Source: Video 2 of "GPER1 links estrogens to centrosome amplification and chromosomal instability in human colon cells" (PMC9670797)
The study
The authors expose human colon cancer cell lines and a normal colon epithelial line to low doses of the hormone 17β-estradiol or the synthetic estrogenic substances bisphenol A (BPA) and diethylstilbestrol, and examine centrosomes, mitosis and chromosome number.

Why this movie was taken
It belongs to a live-imaging set comparing mitosis in cells given solvent (DMSO), an estrogenic substance or low-dose nocodazole. These are asynchronously growing HCT116 colorectal cancer cells, transfected with histone H2B tagged with GFP, so chromosomes and nuclei are green; nothing else is labelled. Cells were in hormone-stripped medium with 10 nM BPA, added about 40 to 45 h before imaging and kept present throughout. Single panel, 40× objective, z-planes 2 µm apart, one image every 2 min. The full recording lasted at least 8 h; this file has 33 frames, about 64 min if none were skipped. No clock is printed. Scale bar 5 µm.

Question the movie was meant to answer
How are the chromosomes arranged and moved as a BPA-treated cell passes through mitosis, and how long does this take?

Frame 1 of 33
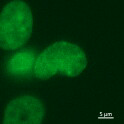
These HCT116 colon cancer cells carry H2B-GFP in their nucleosomes, so the signal reports where DNA is and how tightly it is packed; spindle, centrosomes and membranes are unseen. When a cell enters mitosis, cyclin B-CDK1 and condensin compact the chromatin, the nuclear envelope breaks down, and microtubules from two centrosomes capture kinetochores and gather the chromosomes on a metaphase plate. The spindle checkpoint delays anaphase until kinetochores are attached. HCT116 cells are near-diploid with a largely competent checkpoint, so the experiment asks whether about two days in 10 nM BPA disturbs this alignment, its timing or the separation of sisters.

At this moment the three in-focus nuclei are in interphase: their chromatin is diffuse within smooth borders, and the lowest one has a dark hole that is probably a nucleolus, where DNA is sparse. The central nucleus, about 17 µm long, is kidney-shaped, with a cleft on one side. Its envelope may be indented there by the centrosome and cytoskeleton, but a lobed shape is also common in cancer cells. Its neighbour holds a smaller, brighter, blurred chromatin mass lying outside the focal plane. That could be a rounded cell near mitosis, a compact nucleus sitting higher, or a dying cell; this frame cannot decide.

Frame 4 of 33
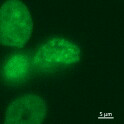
The central cell is entering mitosis, its chromatin condensing from a nearly even field into separate clumps. For the first 4 min the H2B-GFP is hardly grainier than in the neighbouring interphase nuclei; over the last 2 min it brightens and resolves into threads and knots with dark gaps between them, as expected when CDK1-activated condensins compact each chromosome. The cell was therefore probably in late G2, or at the very start of prophase, when the file began.

The chromatin mass also narrows, loses its cleft and becomes uneven at its edge. That fits late prophase or the first minutes of prometaphase, with the envelope weakening or just broken, but H2B cannot show the envelope itself. One lobe blurs as it leaves focus, perhaps because the cell is rounding up, so some of the apparent shrinkage may be tilt. No plate is forming yet.

The compact neighbour stays blurred and shows no chromosome texture, so its state remains open.

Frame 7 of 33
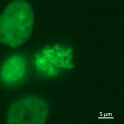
The central cell is now in prometaphase, its spindle probably capturing the chromosomes. Within 2 min of the last note the smooth nuclear outline gives way to a ragged mass with chromosome arms and loops sticking out. This places envelope breakdown about 6 to 8 min into the file, so the previous frame was late prophase, and it gives a start point for timing mitosis.

The chromosomes first crowd into an oblique bright band with lobes on one side, but within the next 4 min that band dissolves into an irregular cluster about 12 by 10 µm. The band was therefore not a stable metaphase plate. Microtubules may be pulling chromosomes back and forth before they attach to both poles, or the whole cluster may be tilting. About 5 min after breakdown, lack of alignment is normal, so it says nothing yet about BPA.

The compact neighbour sharpens into a smooth oval without chromosome texture, which makes mitosis less likely there.

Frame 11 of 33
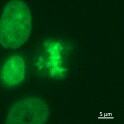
The chromosomes are congressing: most have moved onto a metaphase plate, probably as their kinetochores became attached to both poles and balanced tension drew them to the spindle's middle. The loose cluster first opens gaps, then becomes an X-shaped mass with arms reaching to both sides. Over the next 4 min those arms largely draw in, leaving a bar about 12 by 4 to 5 µm. The spindle axis should run perpendicular to it. The DMSO-treated cell filmed in this study goes from a ring to a plate within about 6 min of envelope breakdown, without a four-armed stage, whereas similar star-like shapes appear in its diethylstilbestrol-treated cell, described there as transiently multipolar. Brief extra poles are thus a real possibility here, but without labelled centrosomes uneven congression remains one too.

A small cluster, probably one or a few chromosomes, now sits about 5 µm off the plate on the side facing the compact neighbour. It was part of an arm that still joined the main mass 2 min ago. It may be held near one pole without a proper attachment to the other, which would keep the checkpoint active. Chromosomes near a pole are known to align late (PMC9101661), so at 12 to 14 min after envelope breakdown the cluster's persistence matters more than its presence.

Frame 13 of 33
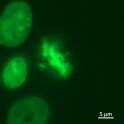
The cell is still in prometaphase: its spindle has most chromosomes on the plate but is still working on the last ones, 16 to 18 min after envelope breakdown. The off-plate cluster shrinks to one small rod, probably one or two chromosomes. Some of its members may have joined the plate, since chromosome arms reach out on that side 2 min after the last note and then draw in, but others could have left focus.

The remaining rod first lies about 7 µm from the plate's midline, then about 5 µm, with its long axis now pointing toward the plate. It may be starting to congress along microtubules, though one step could also be oscillation near a pole.

The plate turns by roughly 30 degrees and the rod shifts in the same sense, so the whole spindle is probably rotating, as dynein at the cortex pulls on astral microtubules. A faint projection on the plate's opposite side suggests alignment is incomplete there too. The sisters have not separated, as expected with an active checkpoint.

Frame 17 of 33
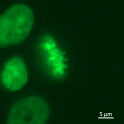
The spindle has brought its last clearly separate chromosomes to the plate, so the cell is now at or close to metaphase. Within 2 min the off-plate rod is replaced by a finger joined to the plate on the same side. The finger is still there 2 min later, then gone by 22 to 24 min after envelope breakdown. This stepwise approach favours real congression, probably by kinetochore motors and then attachment to both poles, over simple loss from focus or oscillation near a pole.

On the opposite side, short projections still come and go, and several are visible now. They may be chromosome arms, which chromokinesins push away from the poles while their kinetochores sit aligned, or a chromosome still oscillating.

The sisters have not separated 24 to 26 min after breakdown. Attachments may be unfinished, or the checkpoint may be satisfied with APC/C still degrading securin and cyclin B. This duration alone does not show a BPA delay.

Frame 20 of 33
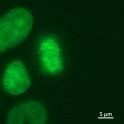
The spindle tightens its metaphase plate over about 4 min, then the chromosome mass suddenly broadens, which may be the first step of anaphase or the plate tilting. The short projections mostly draw in and the plate becomes a compact bar about 12 µm long and 4 µm wide by 28 to 30 min after envelope breakdown, with no separate chromosome in view. This supports completed congression, the condition for silencing the checkpoint.

Within the next 2 min the mass widens to about 6.5 µm, shortens slightly, and its H2B-GFP becomes dimmer and more even. If APC/C has triggered securin destruction, separase has cut cohesin and the sisters are just parting, at a plausible speed. However, no clear gap yet divides two parallel chromosome sets, and a spindle rotating out of the focal plane would also show a wider plate. The neighbouring nuclei shift slightly too, so a focus change may contribute. Anaphase therefore remains unproven, as does any BPA effect on timing.

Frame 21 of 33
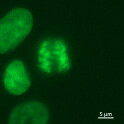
The cell is now clearly in anaphase: separase has presumably cut cohesin, and the spindle is pulling the sister chromatids apart as two parallel sets. Their centres are about 5 µm apart, and the whole array has widened from about 6.5 to 10 µm in 2 min. This settles the previous note's doubt: the broadening was most likely the first step of separation, not a tilting plate. Anaphase therefore began about 28 to 32 min after envelope breakdown. Untreated HCT116 cells average 23.3 ± 6.3 min from cell rounding to anaphase (PMC2719800), and this study's DMSO example takes about 16 to 20 min from breakdown, so this cell is on the slow side, probably because its checkpoint waited for late chromosomes. One cell cannot show that BPA caused it.

Shortening kinetochore fibres and an elongating spindle probably both contribute, but without labelled poles they cannot be told apart. The gap is clean at one end, yet faint chromatin strands still cross it along the middle and other end. They may be arms trailing behind their centromeres, normal this early, or a lagging chromatid or bridge; those should persist as the sets move farther apart.

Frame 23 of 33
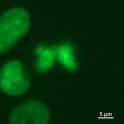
The spindle keeps pulling the sister sets apart, but unevenly: they splay open at one end while the other end stays joined by chromatin. The centres move from about 5 to 6.5 µm apart in the first 2 min, then barely farther in the next 2, while the clean end opens to about 10 µm. Each set also shortens from about 10 to 8 µm, as its chromosomes probably gather toward a pole.

The strands near the joined end merge into a faint, broad link that persists 4 min on, more than 36 min after envelope breakdown. This weakens the idea of arms merely trailing and favours a lagging chromatid or a bridge of unresolved DNA, which could tether that end. However, the sets now blur, so spindle tilt or out-of-focus chromosomes could also fill the gap.

A small lump on the outer corner of one set may be a chromosome lying poleward of the rest. Neither feature can be credited to BPA from one cell.

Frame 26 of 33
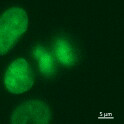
The sister sets are now resolved into two separate masses, and the cell is probably moving from late anaphase into telophase, 42 to 44 min after envelope breakdown. The broad chromatin link thins within 2 min and then gives way to a dim gap, so the previous note's persistent bridge or tether now looks less likely. Late-clearing arms or a lagging chromatid that rejoined a set would fit better. A thin strand could still hide in the blur, and ultrafine DNA bridges lack histones.

The sets swing back to nearly parallel and their axis turns by about 20 degrees, yet their centres stay about 6.5 to 7 µm apart. Both sets blur while the neighbouring nuclei stay sharp, so the dividing cell itself has moved in depth, and its spindle is probably tilting. Tilt may therefore hide some of the distance, although weak elongation is also possible.

The lump beside one set persists through all 6 min and remains joined to it as a side lobe. It probably represents chromosomes incompletely gathered with the rest, which could give a lobed daughter nucleus. Blurring prevents any judgement of decondensation, and cytokinesis is unlabelled.

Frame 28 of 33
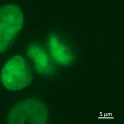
The daughter chromosome sets remain fully apart while they probably reshape in late anaphase or early telophase, 46 to 48 min after envelope breakdown. The gap stays dim with no strand resolved across it, further weakening the bridge reading, though haze at one end could hide a thin link. The centres are only about 6.5 µm apart, some 16 min after anaphase began. The sets of this study's DMSO-treated cell reach about 10.5 µm within 6 to 8 min of anaphase onset, so here either elongation has been weak or, as the unequal focus of the two sets suggests, tilt hides distance.

The set farther from the compact neighbour sharpens into a bent bar about 10 µm long, with one end curving toward its presumed pole. Chromosomes often wrap around the pole this way as the envelope re-forms, but better focus also contributes. The sister set's side lobe is now broader and more continuous with the main mass, so it may be part of a similar curve rather than ungathered chromosomes. Neither set is clearly decondensing.

The compact neighbour keeps a smooth edge and mottled chromatin, favouring interphase over cell death.

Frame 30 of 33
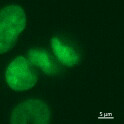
The daughter chromosome sets are probably in telophase, changing shape as they prepare to become nuclei, 50 to 52 min after envelope breakdown, but they are not yet visibly shrinking or spreading. The set farther from the compact neighbour first shows a notch nearly 1 µm deep on its pole-facing side, which shallows to about 0.6 µm 2 min later while the bar keeps its width of about 5 µm. Chromosomes curved around a pole would leave such a hollow. In other work BAF cross-bridges chromosomes as the envelope re-forms (PMC11835388), which could begin to close it, although a focus change could also do so.

The centres move from about 6.5 to nearly 8 µm apart, so spindle elongation may have slowed rather than stopped, or the spindle may be tilting back toward the focal plane. The near set moves closer to the compact nucleus. The gap stays free of any resolved strand.

The near set's side lobe now forms one broad end of the mass, further weakening the idea of a left-behind chromosome. Both sets still lack interphase-like chromatin, so full decondensation has not happened, and cytokinesis remains unseen.

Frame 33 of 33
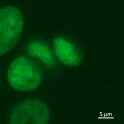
The daughter chromosome sets are being rebuilt into nuclei in telophase, 56 to 58 min after envelope breakdown. The far set's pole-side notch disappears within 2 min and stays filled as the set thickens from about 4 to 5 µm into a smooth oval. This persistence favours real closing of the hollow over a focus change. Envelope re-formation and early decondensation probably both contribute, though neither is labelled and the chromatin is still compact.

The near set becomes a smooth crescent, its hollow facing its presumed pole. It shifts sideways by about 2.5 µm and the line between the daughters turns by nearly 20 degrees while the centres stay about 8 µm apart, so the daughters are probably turning or respreading rather than being driven apart by the spindle.

No bridge or separate chromosome fragment is resolved, but a hidden one remains possible and cytokinesis is unseen. This BPA-treated cell aligned its late chromosomes and began anaphase at about 28 to 32 min, later than the study's DMSO example at about 16 to 20 min, without obvious missegregation. One cell cannot establish or exclude a BPA effect on timing or error frequency, and H2B cannot count chromosomes here.

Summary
The HCT116 cell condenses its chromosomes, gathers them on a metaphase plate and divides the sisters between two future nuclei, which H2B-GFP reports as changes in chromatin packing and position. Its chromatin breaks into threads by 6 min, and the smooth nuclear outline becomes ragged by 8 min, so the envelope probably broke down at 6 to 8 min. The unseen spindle then pulls a loose cluster into an X-shaped mass and, by 20 min, into a plate with a few chromosomes left outside. These join over the next 10 min or so, presumably keeping the spindle checkpoint active meanwhile, and the plate is compact at about 36 min. The chromatin broadens at 38 min and is clearly in two sets at 40 min, as separase presumably cuts cohesin. The sets part unevenly, lose their chromatin link by 50 min, and reach about 8 µm apart. By 64 min they are smooth masses in telophase, still compact.

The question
Partly answered. This BPA-treated cell aligns most chromosomes within 12 to 14 min of envelope breakdown (frame 11), but its last clearly separate ones reach the plate only at 22 to 24 min (frames 13 to 17). It begins anaphase at about 28 to 32 min (frames 19 to 21), divides in two directions, and shows no resolved bridge or left-behind chromosome in telophase (frames 26 to 33). Mitosis to telophase therefore takes at least 56 min; its end is not recorded. The misalignment was temporary. The study's DMSO-treated cell forms a plate within about 6 min of breakdown, shows no detached chromosomes, and begins anaphase at about 16 to 20 min. Published HCT116 cells average 23.3 ± 6.3 min from rounding to anaphase (PMC2719800). This cell is therefore slow, though not far outside normal spread. With one chosen cell per treatment and no spindle or centrosome label, the movie cannot show that BPA caused the late alignment.

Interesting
The chromosomes passed through an X shape before leaving latecomers beside the plate. A transient multipolar spindle could do this; in other colorectal cancer cells, extra poles that merge again leave faulty attachments even when division is bipolar (PMC2719800). The study's diethylstilbestrol cell, described as transiently multipolar, shows similar star-like shapes, and its DMSO cell does not, but uneven congression remains possible. Confidence is low to moderate. Imaging tubulin and centrin with H2B, in BPA and DMSO, would distinguish them.

The sister sets splayed at one end while chromatin joined the other, then stood only 6.5 µm apart when the DMSO cell's sets were already about 10.5 µm apart, and ended at 8 µm. Because the sets blurred while neighbouring nuclei stayed sharp, spindle tilt probably explains part of this; a merotelic laggard, briefly tangled DNA or weak elongation could add to it. Confidence is moderate for tilt and low for the rest. Three-dimensional tracking with CENP-A, and staining for PICH-coated bridges, would test it.

The compact neighbour's nucleus widened from about 8 by 10 µm (frame 11) to 9.5 by 11 µm (frame 33) and became more textured, while its total H2B signal stayed roughly constant and its brightness fell. The same chromatin is therefore spreading, as in a newly divided G1 nucleus that flattens and imports protein, which earlier notes did not consider. Widening is fairly certain, though focus contributes; its cause is not. Earlier frames, nuclear volume and a FUCCI reporter would test it.

